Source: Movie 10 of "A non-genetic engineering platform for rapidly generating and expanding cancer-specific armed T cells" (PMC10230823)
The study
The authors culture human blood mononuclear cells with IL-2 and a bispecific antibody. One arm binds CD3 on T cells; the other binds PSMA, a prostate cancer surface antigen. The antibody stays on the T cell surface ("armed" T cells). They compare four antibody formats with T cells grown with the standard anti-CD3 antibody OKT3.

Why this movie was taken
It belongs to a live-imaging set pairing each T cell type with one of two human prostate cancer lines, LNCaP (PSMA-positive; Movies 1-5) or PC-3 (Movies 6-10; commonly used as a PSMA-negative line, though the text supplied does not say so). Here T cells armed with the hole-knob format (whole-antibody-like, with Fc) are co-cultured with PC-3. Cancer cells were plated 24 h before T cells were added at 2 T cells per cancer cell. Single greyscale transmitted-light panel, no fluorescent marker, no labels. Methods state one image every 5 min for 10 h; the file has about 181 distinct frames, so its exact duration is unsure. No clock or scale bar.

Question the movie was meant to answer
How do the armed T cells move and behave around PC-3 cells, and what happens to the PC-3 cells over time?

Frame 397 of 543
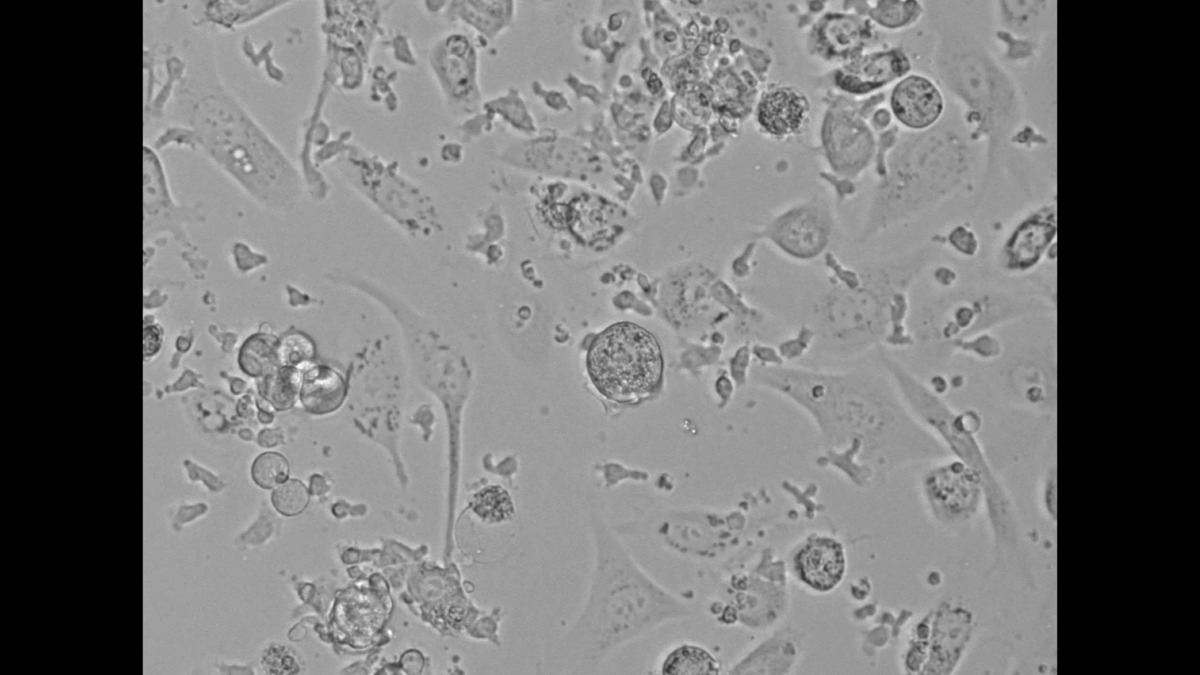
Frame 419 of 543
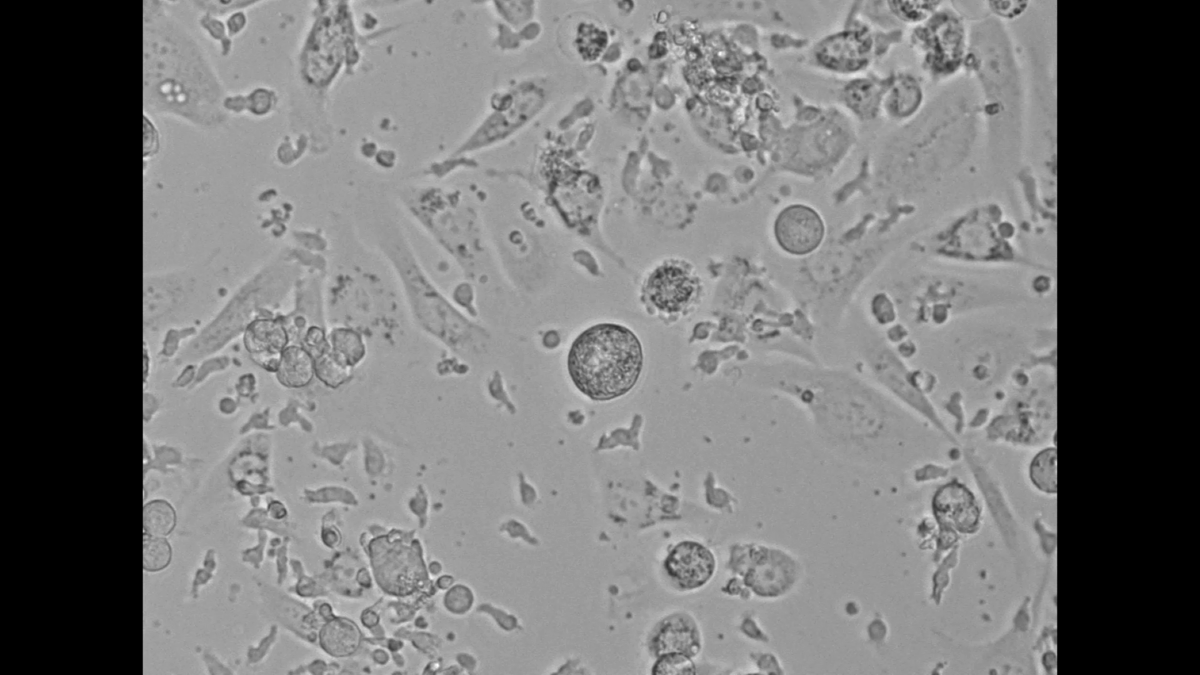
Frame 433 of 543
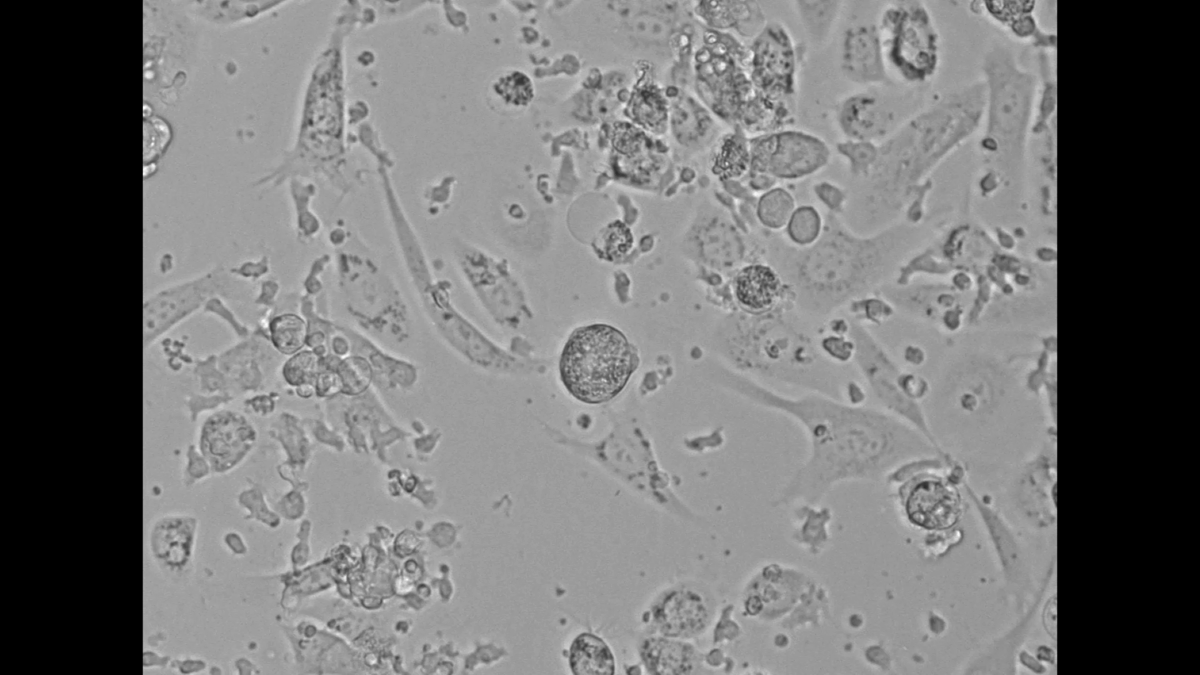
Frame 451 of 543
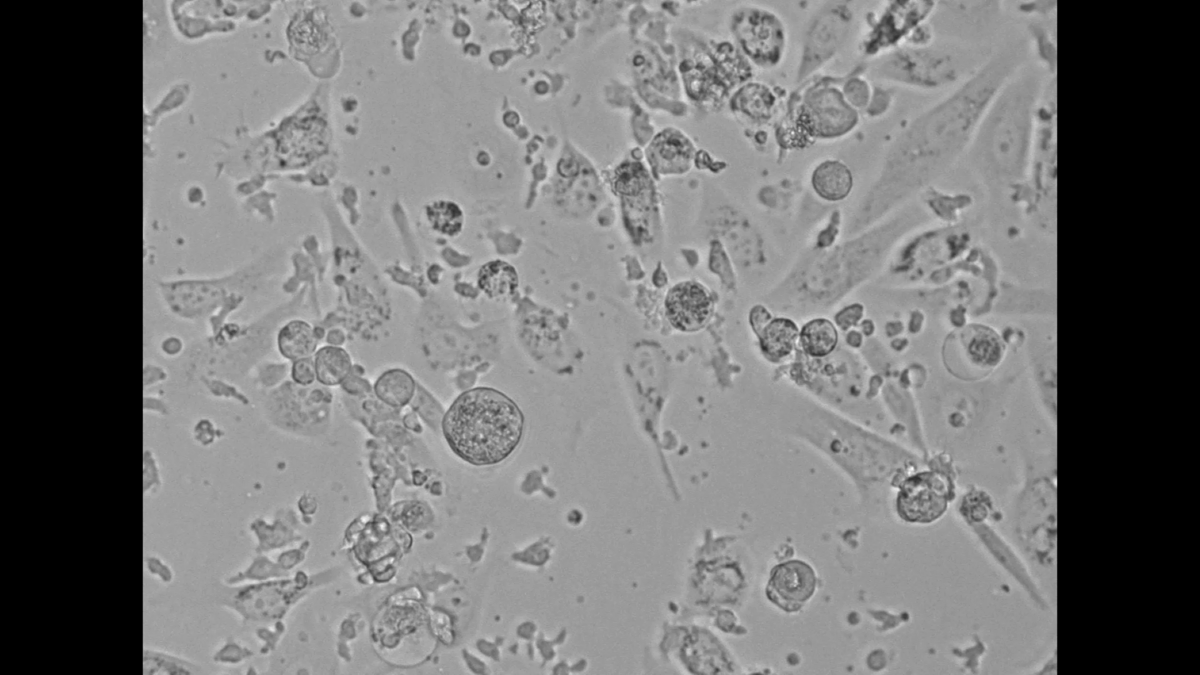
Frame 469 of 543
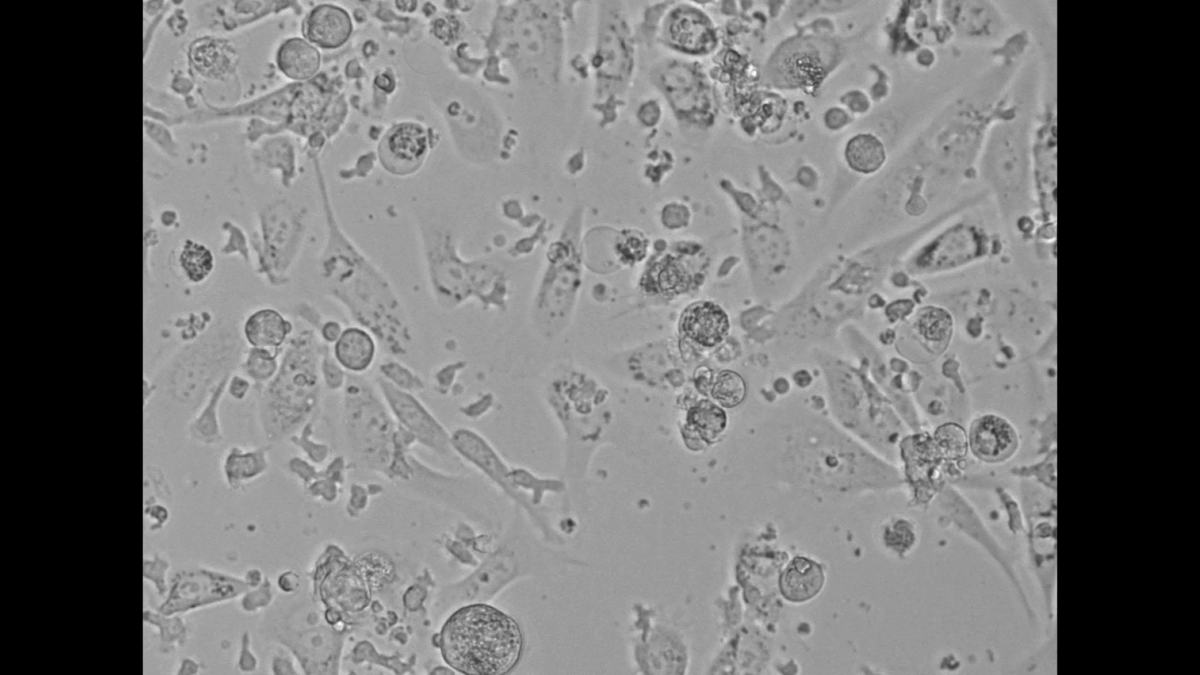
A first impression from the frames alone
Possible continuous track of one PC-3 death, from blebs to condensation to smooth sphere to thin clear halo. Most corpses arrive already dead, so their killers cannot be named. This cell can be followed from the T cell clump. At 397-402 it is a granular ball at the clump's edge. At 417-419 blebs fringe it all round. At 433-451 it is condensed with fewer blebs. At 463-469 it is a sharp-edged dark sphere, and at 479 a thin pale halo seems to lift off one side. The notes took the loss of blebs as a sign against apoptosis. The later halo would instead fit apoptotic blebbing followed by secondary membrane swelling. If so, smoothing is a late death stage and the balloons are its end point. Identity is least sure after 469, because other round bodies lie close by.

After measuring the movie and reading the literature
A dying cancer cell sheds blebs, then smooths
One dying prostate cancer cell can be followed as its coat of small blebs gives way to a smooth outline with a narrow clear rim; the large pale bubble beside it belongs to another dead cell that arrived already swollen.

Cause and type of death cannot be tested here: there is no death marker, T cell label or cancer-only movie. What can be checked is the sequence of shapes in one cell, and the first reader's account needs two corrections.

The movie has 181 distinct images, each shown three times. At 394 no fringed ball sits at the edge of the T cell clump; at 397 one does, already granular and blebbing. So the start of death, and any killer, is missed. From 397 to 421 beads surround it. Between 427 and 436 they collect on one side as a loose cap and a thin smooth line appears round the rest. By 454-478 it is a smooth sphere with a narrow clear crescent. After a jump of about 120 px between 478 and 481, while the field moved about 18 px, a sphere with the same texture, cap and rim continues until cut off by the lower edge at about 505. It does not re-spread or divide.

Beaded texture covers a median 0.92 of the perimeter early and 0.51-0.61 in the cleanest late images, against 0.19-0.59 for a smooth mitotic cell; but several late images remain high where debris or T cells touch it. The rim rests on inspection: two automatic measures failed to confirm it. Condensation is not supported.

First correction: the conspicuous halo at 472-523 belongs to another body, in view from 442 and already ballooned. Both are visible together. Second correction: smoothing is not shown to be the route to balloons. This cell forms no large balloon in view; several balloons carry rough cores; and of two beaded corpses followed for at least 16 images, only this one smoothed. In other movies the full sequence was found in 0 of 4, though sampling was partial. Ballooned corpses recur in Movies 7 and 9, and one Movie 9 corpse gains a clear blister between 349 and 358.

The best reading, by inference, is apoptotic-type blebbing followed by early secondary swelling. That order is established: PMC5216131 shows blebbing then ballooning; PMC6288192 cautions against assigning a gasdermin cause.

The source paper says T cells did not attack PC-3 and plots near-zero PC-3 cytotoxicity; figure S6 could not be displayed. A few corpses of unknown cause do not contradict that. What remains is modest: in this one cell the smooth outline came after blebbing, so smoothness alone is not evidence against apoptosis.

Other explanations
1. The haloed body of 472-523 is the tracked cell: excluded, both coexist from 442. Under 2%.
2. Identity switches within the track: 397-478 is followed image by image with a debris cap as a tag; the 478-481 jump is weakest but texture, cap and rim match. About 5% before 478, 10% at 481.
3. The rim is an optical or focus fringe: against, a one-sided crescent with its own dark line, not seen in the early images; for, failed automatic detection and focus changes. About 20%.
4. Non-apoptotic blebbing in a surviving detached cell: it stays granular and never re-spreads or divides in view, but no viability marker. About 10%.
5. Direct lytic killing with no apoptotic stage: the 9-image bleb stage argues against it for this cell, but onset is unseen. About 15%.
(3 can be true together with the best explanation's bleb stage.)

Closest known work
Nearest: PMC5216131 (opened, passages). DFNA5/GSDME-positive macrophages begin with membrane blebbing and end in secondary necrosis with ballooning, by time-lapse. Same order of shapes; differs in cell type, trigger (etoposide, virus) and in having molecular tests.
PMC6288192 (opened, passages): Jurkat and THP-1 cells bleb over 4 h with no GSDME effect on disassembly; cautions against reading GSDME from shape.
PMC8720079 and PMC12697764 (openings only): GSDME pores in secondary necrosis, and secondary necrosis independent of GSDME.
Left as new: nothing in principle, only one more example in this co-culture. No PC-3 time-lapse of it appeared in one search.

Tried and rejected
Whole-circle edge fit locked onto the granular core and measured no clear area. The arc-based rim detector did not separate early from late (p=0.077). Looking through the clump at 352-394 gave no traceable living precursor. A Movie 9 balloon near (390,360) at 337 was rejected as a repeat because the earlier blebbing body is a different cell. No T cell was named as killer: the cell arrives already blebbing.

